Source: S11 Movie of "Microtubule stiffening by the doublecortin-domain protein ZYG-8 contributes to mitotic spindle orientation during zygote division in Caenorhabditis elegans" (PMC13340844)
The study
The authors change the level or function of ZYG-8, the only Doublecortin-family microtubule-binding protein in C. elegans, by RNAi, a temperature-sensitive mutant or overexpression. They study microtubules and the mitotic spindle in the one-cell embryo during its first division.

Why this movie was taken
It is the untreated comparison for embryos that overexpress zyg-8. It shows one live, untreated embryo expressing mCherry::tubulin, which labels microtubules (shown in grey), both in the spindle and in the astral microtubules that radiate from the spindle poles. It is a single panel at the spindle plane, taken with a super-resolved confocal microscope. The methods give 3.98 s per frame for this set and 0.115 µm per pixel, if the file was not rescaled; playback is 10 times accelerated. There are 46 frames, so about 3 min if none were dropped. No clock or scale bar is visible in the first and last frames.

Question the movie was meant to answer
What do the astral microtubules look like, in particular their shape, in an untreated embryo during division?

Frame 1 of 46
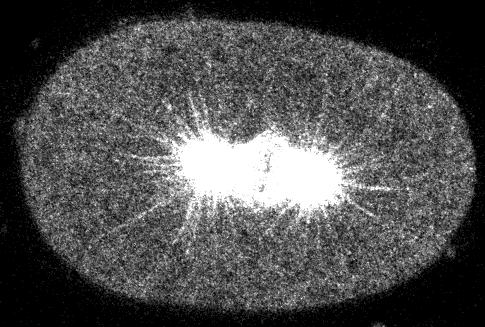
The one-cell C. elegans embryo is preparing to divide with a bipolar spindle: two centrosomes nucleate microtubules inward to the chromosomes and outward as asters. mCherry::tubulin reports polymer as well as free tubulin, which gives the cytoplasm its haze. From other work, astral plus ends grow to the cortex, shrink and are replaced within seconds to tens of seconds. They center and orient the spindle by pushing and by pulling through cortical dynein, with stronger posterior pulling displacing it in anaphase. Astral shape should reflect lattice stiffness, compressive load and cytoplasmic flow. ZYG-8, a doublecortin-family protein that binds the lattice, could alter that stiffness, so this untreated embryo sets the baseline for overexpression.

The spindle is probably in late prometaphase or metaphase: it is compact, near the cell center, slightly tilted from the long axis, and crossed by a thin tubulin-poor band where unlabelled chromosomes probably sit. The contrast saturates the spindle to reveal its faint asters. Most resolved astral fibers are straight or only gently curved, including one reaching from one aster toward the cortex and a slightly bowed one at the other. Many seem short, but fibers leaving the optical plane would too.

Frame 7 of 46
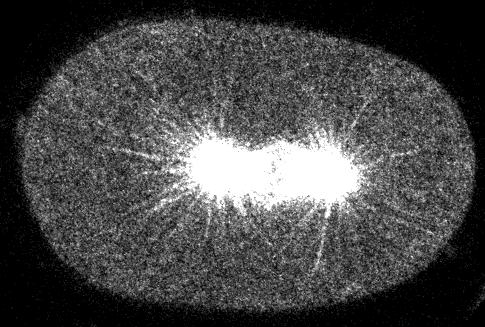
The spindle is being repositioned while its astral microtubules turn over. Over about 24 s it moves a few percent of embryo length toward the more tapered end, its axis levels toward the long axis and it lengthens slightly. The cell outline stays put, so this is movement within the cytoplasm. The tubulin-poor band persists without widening, which fits metaphase rather than anaphase. Net cortical dynein pulling toward that end, probably posterior, could cause the shift.

The individual fibers are short-lived. The long one angling from the opposite aster toward the cortex lasts roughly 16 s, then fades, while another reaches the tapered-end cortex and is lost within a few frames. A new fiber elongates laterally from the leading aster over about 10 s, consistent with plus-end growth, though entry into the optical plane could contribute. It is nearly straight at first and bends gently as it lengthens, perhaps under load or drag. Most others remain straight, as expected of a stiff lattice.

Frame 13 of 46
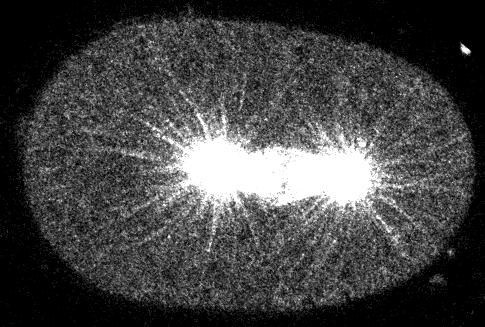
The spindle keeps shifting toward the tapered, probably posterior end while lengthening clearly. Over about 24 s the leading pole advances by some 2 µm and the other pole hardly moves, so pole separation grows by about a fifth. The tubulin-poor band travels with the spindle without clearly widening. That fits late metaphase, perhaps close to anaphase onset, but unlabelled chromosomes leave this open. Stronger cortical pulling on the leading aster is a likely cause, though lengthening within the spindle could contribute.

Both asters now show more resolved fibers, including several running from the leading aster toward the nearby cortex. This could be greater growth or more fibers lying in the optical plane. The lateral fiber noted earlier straightens, is joined by a neighbor at frame 9, and the pair fades by frame 12, roughly 24–28 s after the first one appeared. Another extends obliquely toward the cortex by frame 12. One fiber from the trailing aster bends near its outer end, then is lost distally within seconds, so transient curvature belongs to the untreated baseline, where most fibers remain nearly straight.

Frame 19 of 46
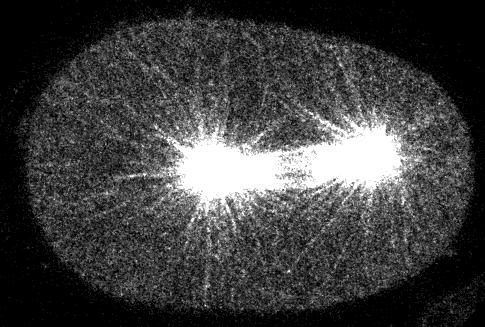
The embryo enters anaphase, and the spindle elongates as it begins to rock. The tubulin-poor band stays narrow through about frame 15, then widens from frames 16–17 into a gap crossed by lengthwise streaks, probably midzone microtubules between separating chromosomes. Pole separation grows by roughly a fifth over 24 s, mostly through movement of the leading pole, which also identifies that end as posterior more securely.

That pole swings toward one side by frame 16, then reverses and crosses toward the other by frame 19, covering about a tenth of the cell's width. The anterior pole moves much less. In other work, such rocking reflects alternating cortical dynein pulls, stronger posteriorly, opposed by centering microtubules.

One anterior fiber extends to the lateral cortex almost straight over about 12 s, while another arcs gently over the spindle and then shortens. Posterior fibers tilt as their pole swings, some bending slightly, perhaps through drag or cortical contact. Most still resist marked bending despite this motion.

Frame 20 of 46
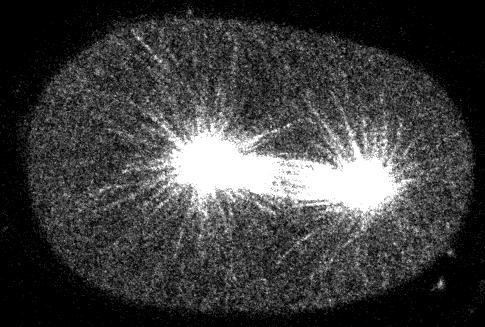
The spindle pivots sharply as anaphase rocking continues. In one 4 s interval the posterior pole reverses and crosses about a tenth of the cell's width, while the anterior pole shifts slightly the opposite way. Pole separation barely changes, so this step is almost pure rotation. A likely cause is a switch in the balance of lateral dynein pulls on the posterior aster, with the stiff midzone coupling the two poles. The tubulin-poor gap keeps about the same width, and its lengthwise streaks are clearer, supporting midzone microtubules between separating chromosomes.

The posterior aster now shows its longest fibers on the side it is leaving. They sweep back toward the cell middle and bow only slightly, even at this speed, so drag alone does not buckle them. The anterior fiber over the spindle looks longer and nearly straight, through growth or by rotating into the optical plane. Another straight anterior fiber segment lies near the lateral cortex.

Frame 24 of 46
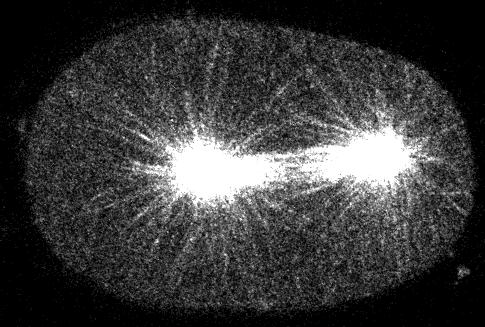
Anaphase rocking continues as the spindle elongates, with the midzone linking its two ends. The posterior pole finishes its swing within about 4 s, then reverses and over 12 s crosses roughly a sixth of the cell's width. The anterior pole moves less and mostly in the opposite direction. Pole separation grows by about a tenth, largely by posterior advance after the reversal, and the tubulin-poor gap lengthens while its streaks persist. This fits continued separation of the unlabelled chromosomes, driven by cortical pulling, midzone sliding or both. The outline shows no clear furrow.

The asters give a fuller baseline. As the posterior pole approached one side, a fiber there that had been nearly straight bowed into an arc, then was no longer distinct 4 s later. Compression, drag or tilting through the optical plane could explain this. After the reversal, posterior fibers on the new leading side lean back toward mid-cell, a few gently bowed. Anterior fibers, including one extending toward the lateral cortex, stay nearly straight, so marked curvature remains occasional and brief.

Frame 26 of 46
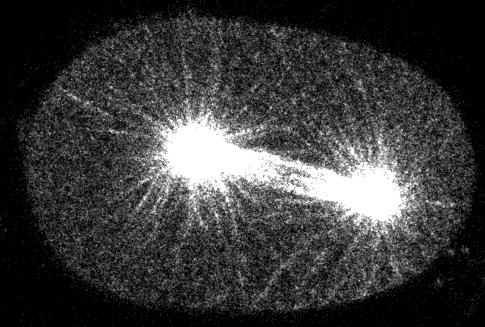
The spindle makes another rocking stroke, this time almost pure rotation. Over 8 s the posterior pole reverses and crosses about an eighth of the cell's width, more of it in the second 4 s, while the anterior pole moves about half as far the opposite way. Pole separation grows by only 2–3%, so elongation slows while the axis turns. A shift in lateral dynein pulling on the posterior aster probably drives this, with the midzone transmitting the turn. The midzone's streaks look more continuous across the gap by frame 26, through bundling or the spindle tilting in the optical plane.

Posterior fibers on the newly leading side reach toward the nearby cortex at frame 25. At frame 26, longer ones there trail obliquely toward mid-cell and bow gently, while those on the opposite side now appear short, through shrinkage or leaving the plane. One anterior fiber segment runs straight toward the anterolateral cortex, and others bend only slightly. Even this fast swing produces no marked buckling, consistent with the baseline so far.

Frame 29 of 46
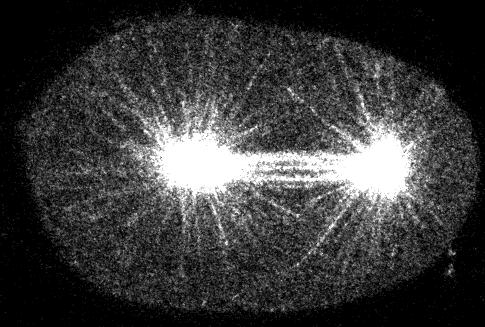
Rocking carries the spindle back toward the long axis while it lengthens modestly. The posterior pole creeps slightly further in its earlier direction for about 4 s, then reverses quickly and slows over the next 4 s, returning by about a tenth of the cell's width. The anterior pole shifts slightly the other way. Pole separation gains about 4–5% over 12 s, nearly all of it before frame 28 and none in the last 4 s, so some elongation continues as the axis turns. Lateral dynein pulls probably swap dominance again, perhaps with centering microtubules helping.

Several parallel tubulin bundles now cross the gap, so the midzone looks well ordered, although alignment with the optical plane may sharpen them.

The straight anterior fiber reaches almost to the anterolateral cortex at frame 27, then is no longer distinct 4 s later. By frame 29, a long posterior fiber runs obliquely toward mid-cell almost straight. Another, on the opposite side, persists through the slowing swing with little bending. A posterior fiber reaching the lateral cortex bows gently. The asters thus remain mostly straight through the reversal; no furrow is evident.

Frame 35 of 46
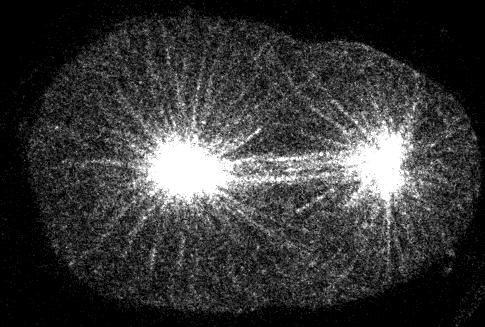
The spindle keeps rocking as cytokinesis begins. The posterior pole swings for about 8 s through roughly 7% of the cell's width, pauses, then returns over the next 8 s and stalls; the anterior pole moves the opposite way. Pole separation grows by only about 5% in 24 s, now mainly because the anterior pole drifts anteriorly. A furrow appears on one lateral side around frames 32–33 and is about 1 µm deep by frame 35, overlying the midzone. Actomyosin contraction, positioned by midzone and astral signals, probably drives it. The opposite cortex shows at most a faint dip, so ingression starts asymmetrically.

The posterior centrosome flattens across the spindle axis from frame 33, probably as lateral dynein pulls stretch a loosening scaffold. The midzone narrows to fewer, clearer bundles.

Two posterior fibers bow gently during the first stroke. A fiber spanning the short gap from the posterior pole to the lateral cortex stays straight at frame 32, and most anterior fibers also remain straight. Fibers from both asters now point toward the furrow region.

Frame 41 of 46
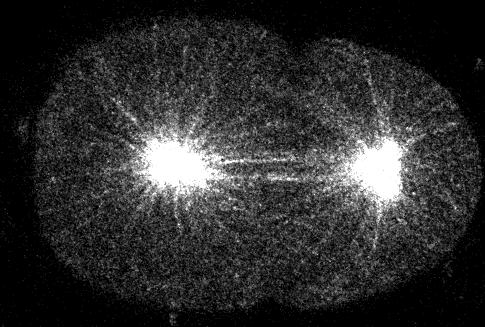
Cytokinesis advances while spindle rocking dies down. The first furrow deepens into a cleft about 3 µm deep. A shallow notch opposite it, faint at frame 36, is clear by frames 38–39 and stays about half as deep; the contractile ring is evidently ingressing unequally. At the same time the anterior cortex draws back from a small body at the anterior tip, perhaps a polar body, leaving a gap by frames 38–39; contraction or cytoplasmic flow could cause this. The posterior pole makes one small swing, about 4% of cell width by frame 38, then drifts partly back over 12 s. Lateral pulling is probably weakening as the asters reorganize. Pole separation gains about 4%, again mainly from anterior pole drift. The posterior centrosome stays broad across the spindle axis.

The midzone goes from several bundles to two main ones, and by frame 41 these are strongest centrally and anteriorly. They may be consolidating and losing polymer near the posterior chromosomes, though tilt could hide segments.

At frames 39–40, fibers from the two asters meet in a shallow arch beside the midzone on the first-furrow side, probably two overlapping arrays rather than one buckled microtubule. Other fibers remain straight or gently bowed. By frame 41, fewer long ones are resolved, through shortening, bleaching or focus.

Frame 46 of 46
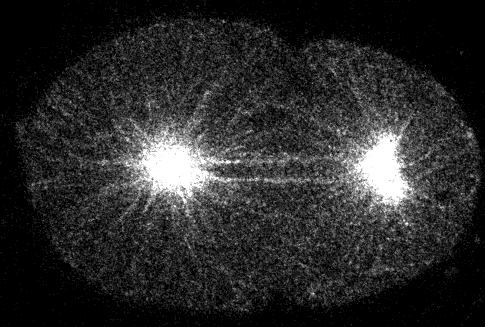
The embryo is in telophase-like late division: spindle rocking has all but stopped, while the posterior centrosome keeps flattening across the spindle axis into a crescent, concave toward the posterior cortex. Cortical dynein probably pulls its loosening scaffold apart at both ends. The poles separate only slightly further, and neither furrow clearly deepens. From frame 43 the anterior cortex re-expands, by roughly 1–2 µm beside the small body at the anterior tip and less elsewhere, closing the gap that had opened there. Relaxing anterior tension, or cytoplasm displaced by contraction elsewhere, could push it out.

Two midzone bundles persist. The lower one can be followed almost to the posterior chromosome region, while the upper one stays weaker in its posterior half, so some polymer loss there remains possible alongside tilt or focus.

The arch between the asters lasts through frame 45 and fades by frame 46, with its peak beneath the deeper furrow, where two nearly straight arms meet, consistent with overlapping arrays. A posterior lateral fiber stays straight, lengthens, then is lost within about 12 s, while several anterior fibers fan toward the cortex nearly straight. Overall, untreated astral microtubules are mostly straight and short-lived, with gentle, occasional bends.

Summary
The one-cell embryo uses short-lived astral microtubules to link its spindle to the cortex. From other work, cortical dynein pulls on these microtubules more strongly from the posterior. The spindle first moves posteriorly and lengthens by roughly a quarter while its tubulin-poor chromosome band stays narrow, as expected of metaphase (0–56 s). Anaphase begins at about 60–64 s, when that band starts to widen into a gap crossed by midzone microtubules. The posterior pole then rocks from side to side by roughly a tenth to a sixth of the cell's width per stroke, while the anterior pole moves less and mostly oppositely. Rocking is strongest at about 60–115 s and has nearly stopped by 179 s. Pole separation roughly doubles over the movie, from about 12 to 24 µm, at first through posterior advance and later through anterior drift. A furrow appears over the midzone on one side at about 123–127 s; a shallow notch opposite it is faint at about 139 s and clear by 147–151 s. The anterior cortex draws back as the furrow deepens and re-expands from about 167 s. Cytokinesis is still incomplete at the end, with two midzone bundles remaining.

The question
Untreated astral microtubules are mostly straight or gently curved, radiate from both centrosomes, and often stay in view only seconds to about half a minute. Among resolved segments at least 4 µm long, the typical bow is about 2% of segment length, and nine in ten bow by less than about 6%. Frames 19, 24 and 35 show this best; frame 20 shows only slight bowing during a fast swing. Clearer bends are occasional and brief: a distal bend by frame 13, and an arc at frame 21 that bows by about 9% and is gone 4 s later. The arch in frames 39–45 is probably two overlapping arrays. The movie answers the question clearly for fibers resolved in this plane, but partly overall: saturation hides their bases, out-of-plane segments are lost, and this is one embryo. It cannot by itself show what ZYG-8 contributes; the same measure in the study's one overexpressing embryo movie gives a similar typical bow (about 2.5%), too few embryos to settle a difference.

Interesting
1. The posterior centrosome flattens from frame 33 into a crescent by frame 46, while the anterior one stays rounder. This is known in other embryos, where posterior flattening is attributed to microtubule pulling (PMC13643532) and depleting GPR-1/2 slows posterior disassembly by about a quarter and prevents the centrosome's large expansion (PMC5829501). I am confident of the shape and of its likely cause, though this movie reports tubulin rather than the scaffold. Whether changing ZYG-8 alters the flattening could be tested by imaging SPD-5 with a tag that permits normal flattening, since some GFP tags block it.

2. Rocking and elongation are not locked together: at frames 19–21 and 24–25 the spindle pivots with almost constant pole separation, yet it lengthens during other swings (frames 17–19, 21–24 and 27–28). Lateral and axial forces may be balanced separately, with the midzone linking the poles. I am fairly sure of the pattern in this plane, less of the mechanism, and out-of-plane tilt could hide length changes. Tracking poles in 3D in many embryos, with midzone ablation, would test it.

3. The furrow starts on one side (frames 32–35) and stays deeper there, next to the arch between asters. Unilateral furrowing is usual in this zygote: it is attributed to incompletely understood spindle-independent signals and depends on anillin in the contractile ring (PMC12013513), so the arch is more likely a neighbor of the furrow than its cause. Imaging myosin with tubulin and cutting one side's astral fibers would test whether asters choose the leading side.

